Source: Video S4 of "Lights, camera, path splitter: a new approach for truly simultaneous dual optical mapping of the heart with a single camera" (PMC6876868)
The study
The authors build an optical mapping system with one camera, one excitation light and a path splitter that records voltage and calcium dyes at the same time, and test it on isolated, perfused rat and piglet hearts.

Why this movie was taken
It shows the system on a larger heart. An excised juvenile pig heart, suspended and perfused, carries Rhod2 (calcium) and RH237 (voltage); blebbistatin reduces motion. The heart is in ventricular tachycardia (cycle length 150 ms). This movie is the calcium channel of the epicardium; Video S3 is the simultaneous voltage channel. Single panel: colour overlay on a grey camera image, box blurred with a 15 × 15 kernel. The colour scale is not given; warm colours presumably mean higher calcium signal. Piglet hearts were typically imaged at 406 frames per second, but this movie's frame interval is not stated. No clock or scale bar; the heart is about 5.0 cm from base to apex. Orientation is not labelled.

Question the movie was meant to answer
How is the calcium signal distributed over the heart surface, and how does it change over time, during ventricular tachycardia?

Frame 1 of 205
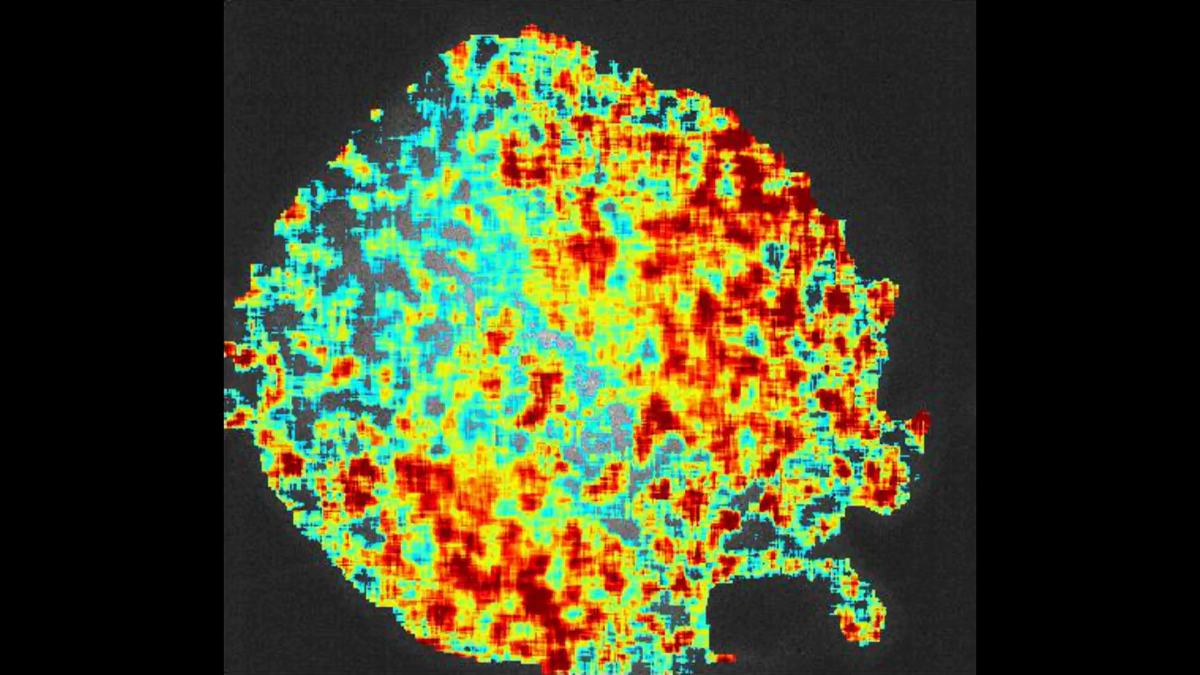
This is the epicardial face of a perfused juvenile pig heart, a sheet of ventricular myocytes coupled by gap junctions. As an action potential passes from cell to cell, L-type channels admit calcium, which opens ryanodine receptors and releases far more from the sarcoplasmic reticulum. SERCA and the sodium-calcium exchanger then clear it. Rhod2 reports this transient, while blebbistatin blocks myosin, so calcium can cycle with little contraction.

In ventricular tachycardia a ventricular source, either a re-entrant circuit or a focus, drives a beat every 150 ms, about 400 per minute, leaving little time for calcium removal. The movie asks where calcium is high and how that pattern travels.

Already the ventricle is out of phase with itself. Myocytes along one broad flank, and a second group on the opposite lower border, carry high Rhod2 signal, while a territory between them reaching the other flank is low, partly below display threshold. That fits sequential activation: at typical ventricular conduction velocities (about 0.5 m/s), crossing 5 cm takes roughly 100 ms, much of a cycle. The fine mottling within each territory is probably noise rather than cell-scale release. One frame cannot show whether the high regions are rising or recovering, or whether the wave re-enters.

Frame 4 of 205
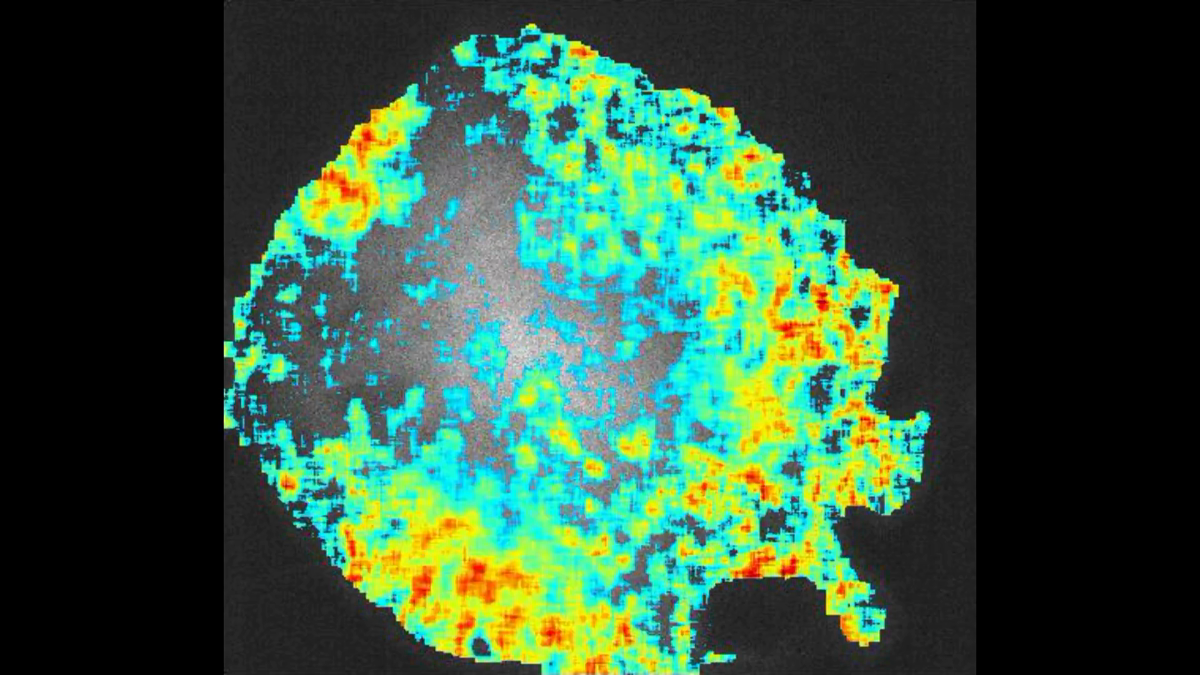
The myocytes that carried high calcium are now recovering, while a new release begins in the ones that recovered first. Rhod2 signal falls over the centre and the upper part of the broad high flank, so the low territory widens inward. The lower part of that flank and the opposite lower border stay high longest. This answers the earlier question: those regions were mostly on the declining phase, with SERCA and the exchanger clearing calcium, and the staggered recovery probably follows the order of activation. Part of the abrupt fall after the first frame may come from filtering at the start of the recording.

On the opposite upper margin, beside the low territory, a small patch appears, strengthens and extends inward and along the border. Its growth over successive frames suggests a new wavefront triggering release in recovered cells. It could be a wave arriving from the hidden side of the heart or a local breakthrough or focus; its emergence at the visible edge does not distinguish these.

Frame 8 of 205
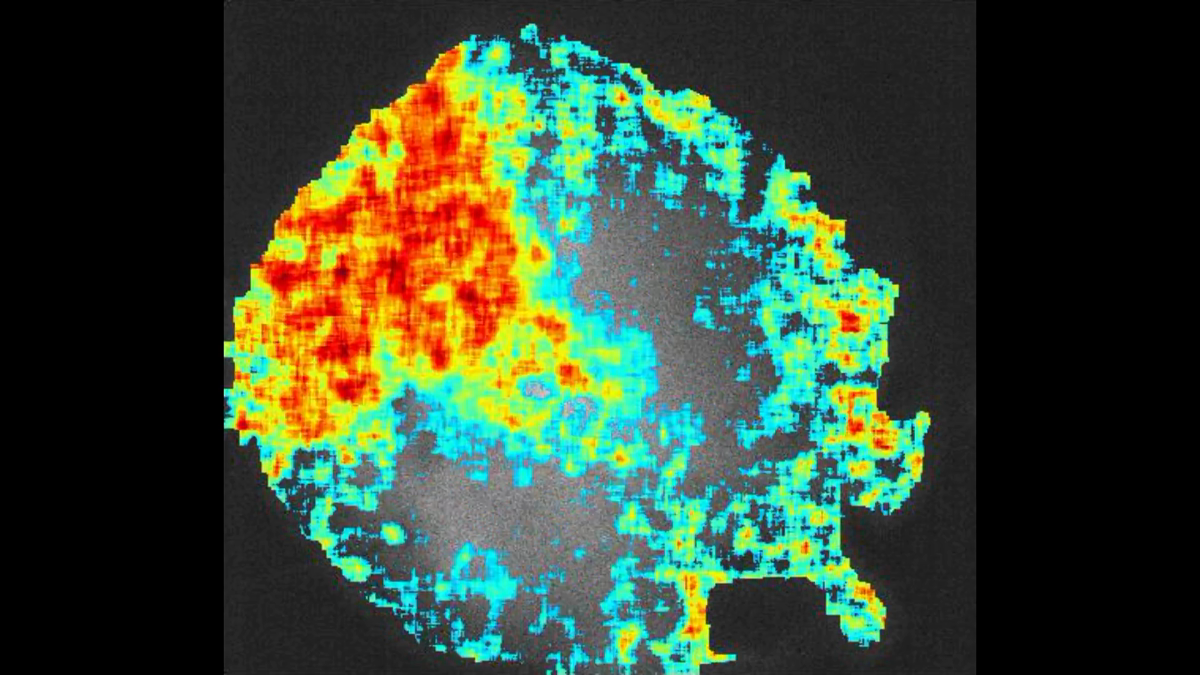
A wave of calcium release is now sweeping the ventricle. The small patch at the upper margin has grown, frame by frame, along the border and inward, until myocytes across that flank carry high Rhod2 signal and intermediate signal reaches the centre. This confirms a propagating front: each depolarised cell excites its neighbours through gap junctions, and L-type calcium entry triggers sarcoplasmic release. Newly reached cells climb from below threshold to near their maximum in about two or three frames, and those behind stay high, so an early plateau trails the front.

Ahead of it, the lower border has lost nearly all its signal and the low territory now extends across the opposite flank. Those cells have cleared calcium and are probably excitable again. The patchy signal persisting on the far rim and projections may be partly noise from dim tissue. The front has spread outward without visibly turning, so re-entry remains undecided.

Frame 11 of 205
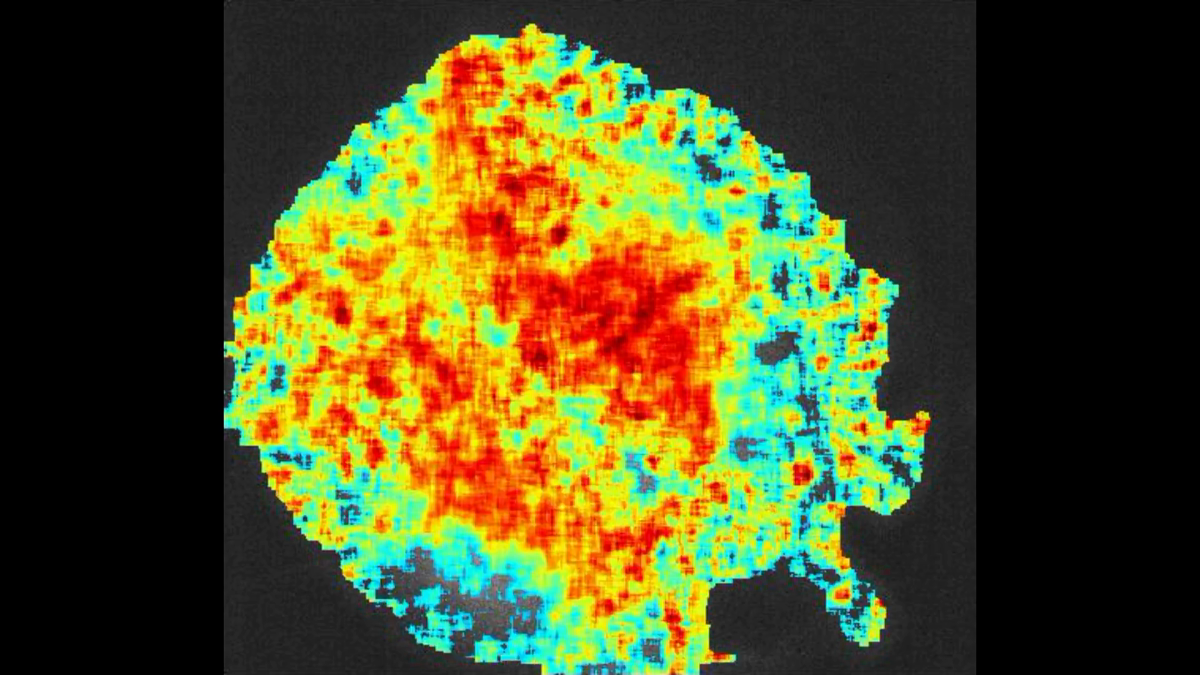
The calcium wave has now crossed most of the visible ventricle, and the myocytes that released first are starting to recover. Release has advanced from the first flank through the centre, and also toward the lower border, so the strongest Rhod2 signal now lies in newly activated cells. Behind them the first flank has slipped from near-maximal to intermediate, lowest at its outer margin, as SERCA and the exchanger probably begin to outpace release.

Only a pocket on the lower border and patches of the far flank remain low. These areas were high in the first frame, so the cells activated late in the last beat are late again, consistent with a repeating path. The front's slower apparent advance at the far flank may partly reflect the heart curving away.

Crossing several centimetres in about seven frames at 406 frames per second would need roughly 2 m/s, too fast for ordinary ventricular conduction, so the movie probably skips frames. The front now bends around the lower pocket, reaching the border beside it, toward the projections, while the pocket itself is still low. Bending around late tissue is not yet a circuit, so re-entry stays open.

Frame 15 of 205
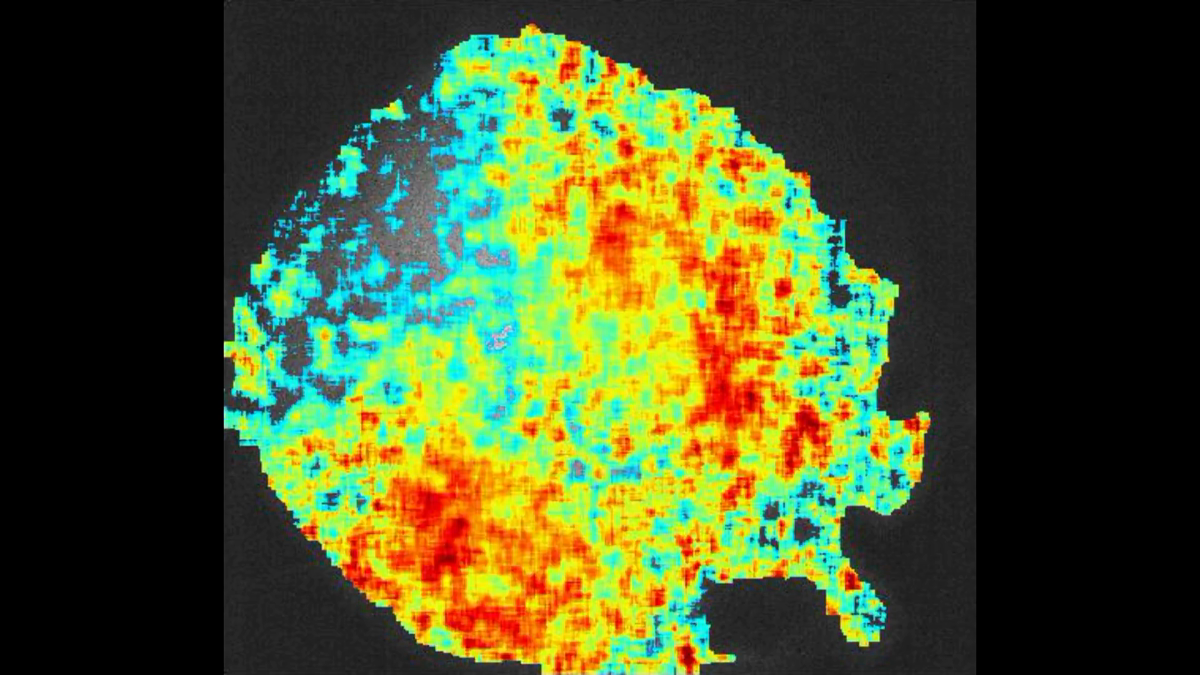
The calcium wave has finished crossing the visible ventricle, and recovery now follows it along much the same path. Myocytes in the late pockets released last: the lower pocket filled at about frame 13, two frames or so after the tissue on either side of it along the border. Wavefronts therefore closed on it from several sides and probably collided there, since each ran into muscle that had just fired.

Meanwhile the first flank, already slipping, kept losing Rhod2 signal from its upper margin inward, and much of it is now below threshold. Its fall takes several frames against two or three for the rise, as expected when SERCA and the exchanger pump out what ryanodine receptors release quickly. Below threshold need not mean full diastolic calcium.

The lower border and a band toward the far flank are still high, so the ventricle again resembles frame 1. If that is nearly one 150 ms cycle, each frame spans roughly 10 ms, supporting skipped frames and ordinary conduction speed. No new front has appeared, and no circuit closes on this face, so re-entry remains untested.

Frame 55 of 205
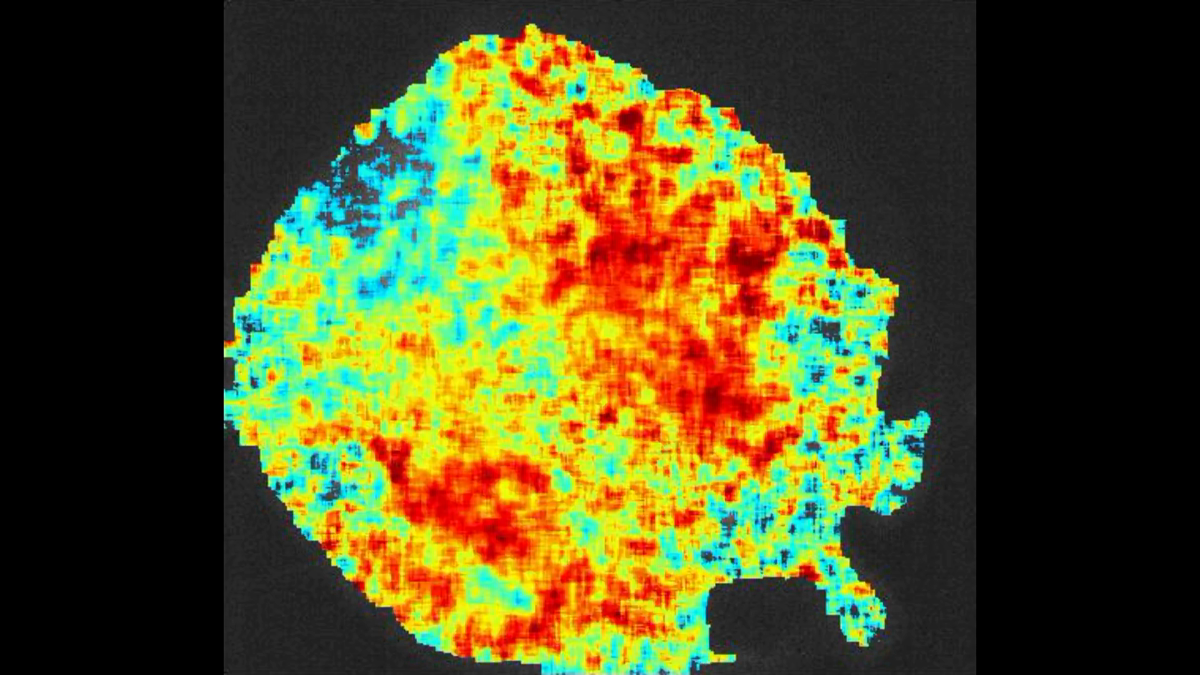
The ventricle is still in the same regular tachycardia, each beat releasing calcium along essentially the same path. About three beats separate the two frames, and the current one shows nearly the same phase: the upper margin of the first flank is already recovering while the centre, far flank and lower border remain high. The slightly smaller low area reflects a marginally earlier phase, not slower calcium removal.

In the latest beat, release again began at that margin around frame 45, filled the first flank by frame 50 and reached the lower and far pockets last, around frames 53 to 55. This stable sequence argues against wandering waves or fibrillation. Successive onsets imply about 14 frames per beat, or 11 ms per frame, so the crossing takes roughly 100 ms. The straight path from margin to late pockets is about 3.5–4 cm, giving 0.3–0.4 m/s, somewhat below the 0.54–0.59 m/s mean reported for pig ventricles at 90 beats per minute (PMC10488835).

The new patch appears while late cells still hold calcium from the previous beat. That overlap would suit re-entry through hidden tissue, but a focus would do the same, since calcium outlasts the wavefront. The front again closes around the lower pocket, but no circuit is visible.

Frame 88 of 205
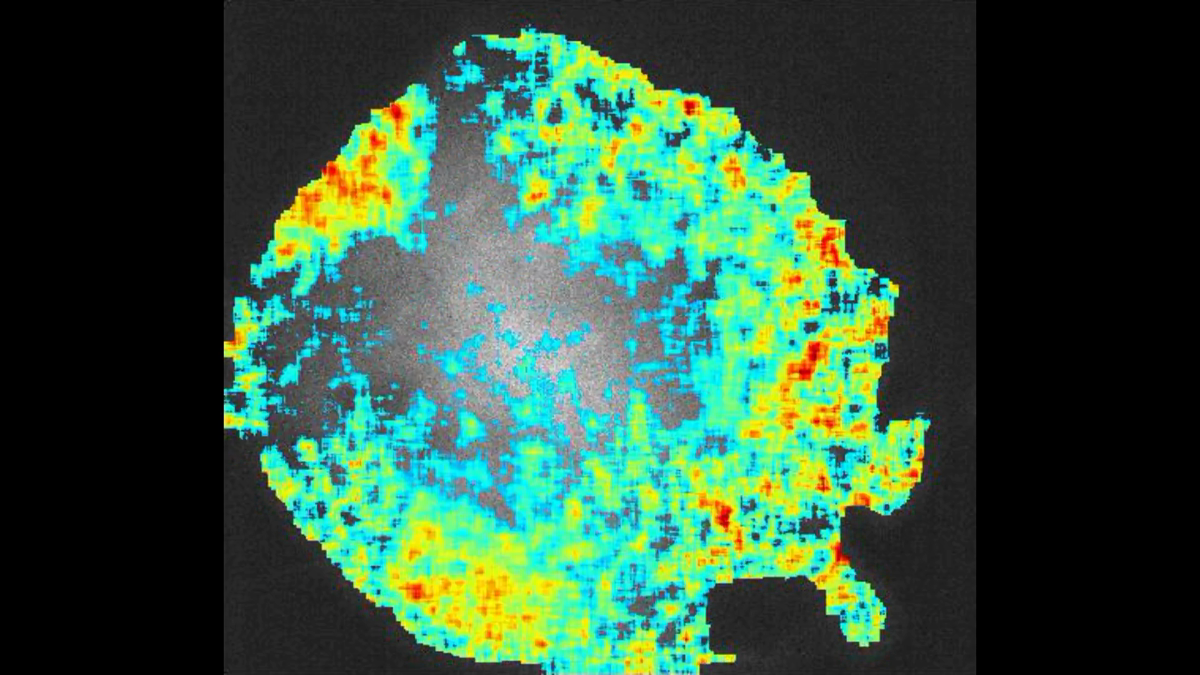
The ventricle is starting another beat in the same tachycardia: myocytes at the upper margin of the first flank are releasing calcium again, while the far flank and lower border still hold an intermediate Rhod2 signal from the last one. This margin had also just begun releasing 14 frames earlier, so timing and origin have held over the roughly two and a third beats since frame 55.

The intervening beat adds detail. By frame 77 the front was pushing through the centre along a diagonal band, leaving one low pocket toward the far flank and another at the lower border, which filled last. Residual calcium raises the band's baseline, but its cells also reached half of their own rise about four frames (roughly 45 ms) before the pockets, so the lead is real. Faster conduction along myocyte fibres could produce it, as could activation rising from deeper muscle. The origin cells peaked around frames 76–79, fell below threshold by about 85 and fired again by 88. Their low phase lasts only a few tens of milliseconds, so diastolic calcium may stay elevated. The same margin restarts with no returning front visible, leaving a focus and hidden re-entry both possible.

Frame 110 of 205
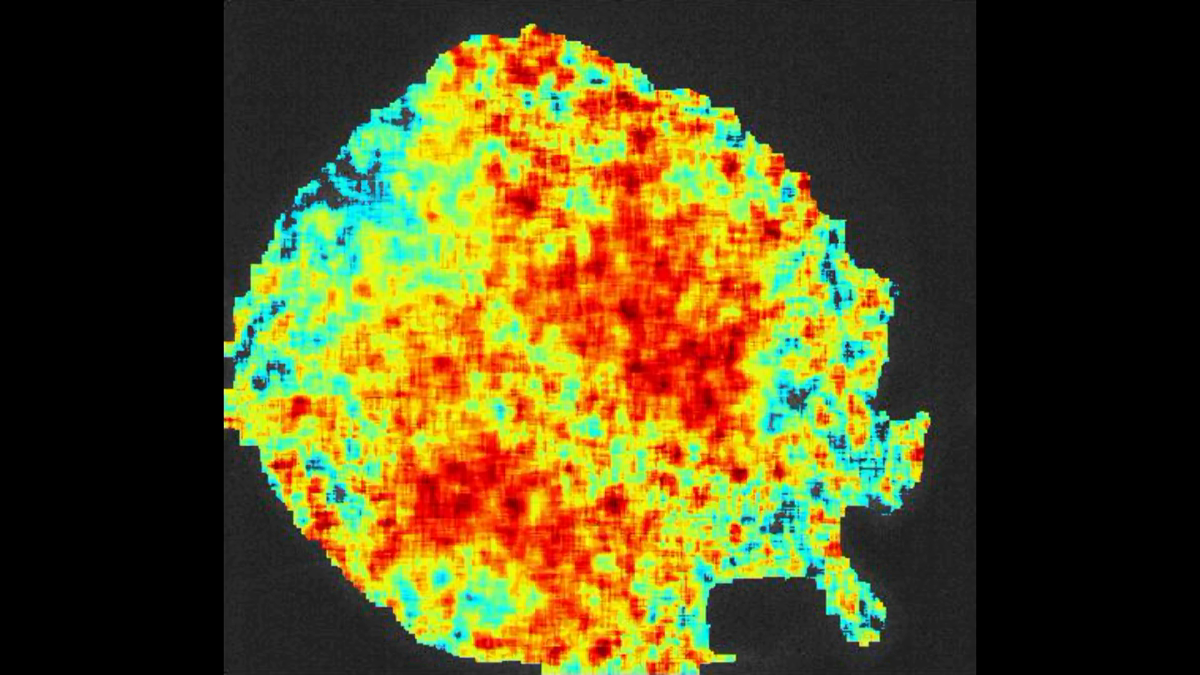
The ventricle is repeating its beat with no visible drift: one 88-like phase returns at about frame 102, and frame 110 closely matches frame 96, 14 frames earlier. Now the upper margin of the first flank is recovering while Rhod2 signal peaks through the centre and toward the lower border, where a small late pocket is still filling.

Frames 96 and 110 belong to consecutive beats, and their similar signal level and extent give no sign of large calcium alternans, the beat-to-beat alternation that fast rates can cause when the sarcoplasmic reticulum refills incompletely. Release and reuptake are therefore probably balanced. Less than 1% of the surface is near the top of the display range in either frame, so saturation is unlikely to be hiding a difference, although the scale is uncalibrated.

At frame 105 the front again sent a tongue through the centre between two low pockets, as at frame 77, two beats earlier. This points to a stable conduction path, perhaps set by fibre direction, though a fixed recovery pattern would also repeat. Every beat still enters at the visible edge, so its source remains unresolved.

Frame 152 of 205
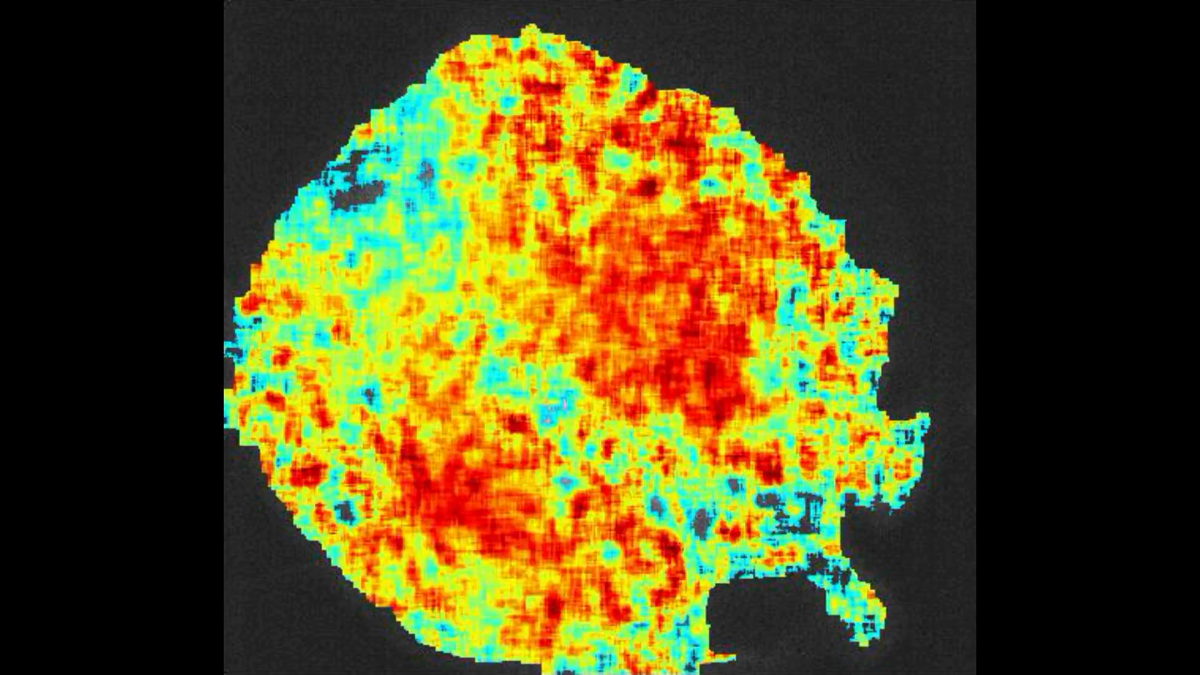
The ventricle is still in the same tachycardia three beats later, with no sustained change in its calcium handling. At this matched phase the origin margin is recovering, while myocytes through the centre and lower border hold high Rhod2 signal; the lower pocket is slightly fuller, so the phase is marginally later.

In the latest beat, release restarted at that margin around frame 143, ten beats after the first onset at about 14 frames each, and reached the late pockets around 150–152. The tongue through the centre appeared again at frame 147, which strengthens the case for a fixed conduction path.

Before it arrived, the centre again fell below threshold, so SERCA and the exchanger are still clearing calcium between beats, although signal normalisation could hide a slow diastolic rise. Three is an odd number of beats, so the match also argues against large alternans. The origin remains at the visible edge, leaving focus versus re-entry unresolved.

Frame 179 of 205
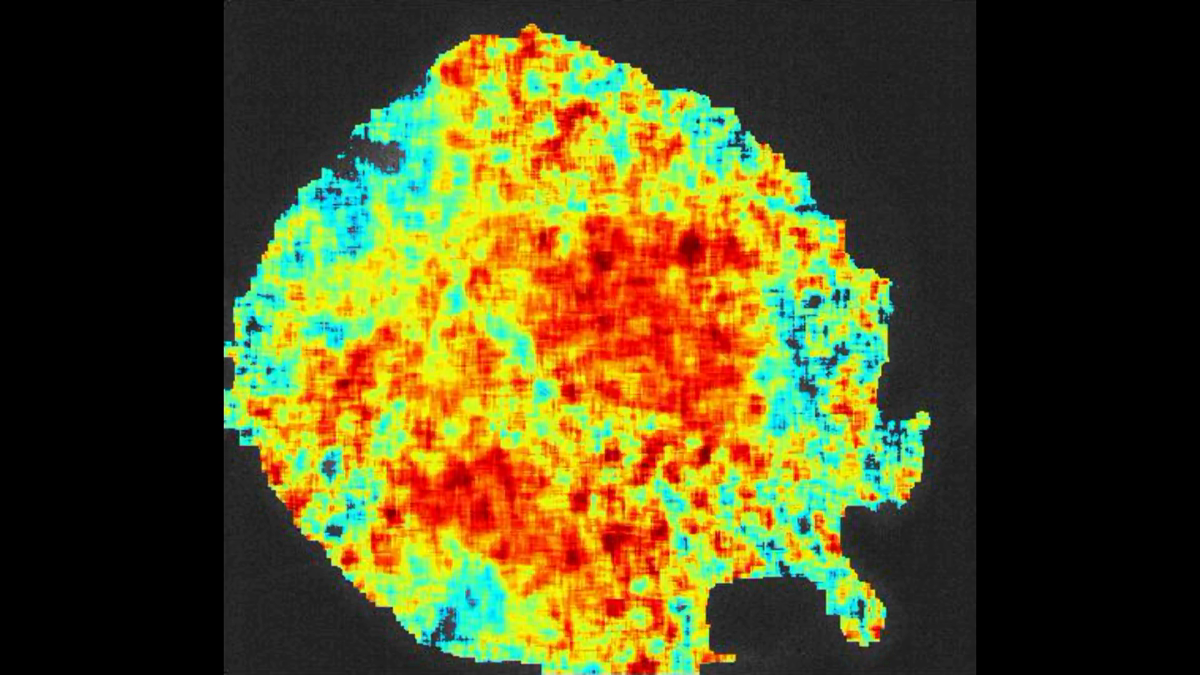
The ventricle is still in the same tachycardia, almost two beats later, and its calcium cycling has not visibly weakened. The low pocket at the lower border and the lower far-flank signal reflect a slightly earlier phase, not failed activation: 27 frames is just short of two 14-frame beats, and frame 165, one beat back, shows nearly the same pattern. That agreement between consecutive beats again argues against large alternans.

In the latest beat, release restarted at the upper margin around frames 169–170, while late cells on the lower border and far flank still held calcium. Between frames 172 and 174 the front spread roughly twice as far down the flank as toward the centre, where its edge stayed steep, before the tongue crossed by 177. Such unequal spread fits faster conduction along fibres than across them, though a front rising obliquely from deeper muscle could look similar. No returning front is visible, so the source remains unresolved.

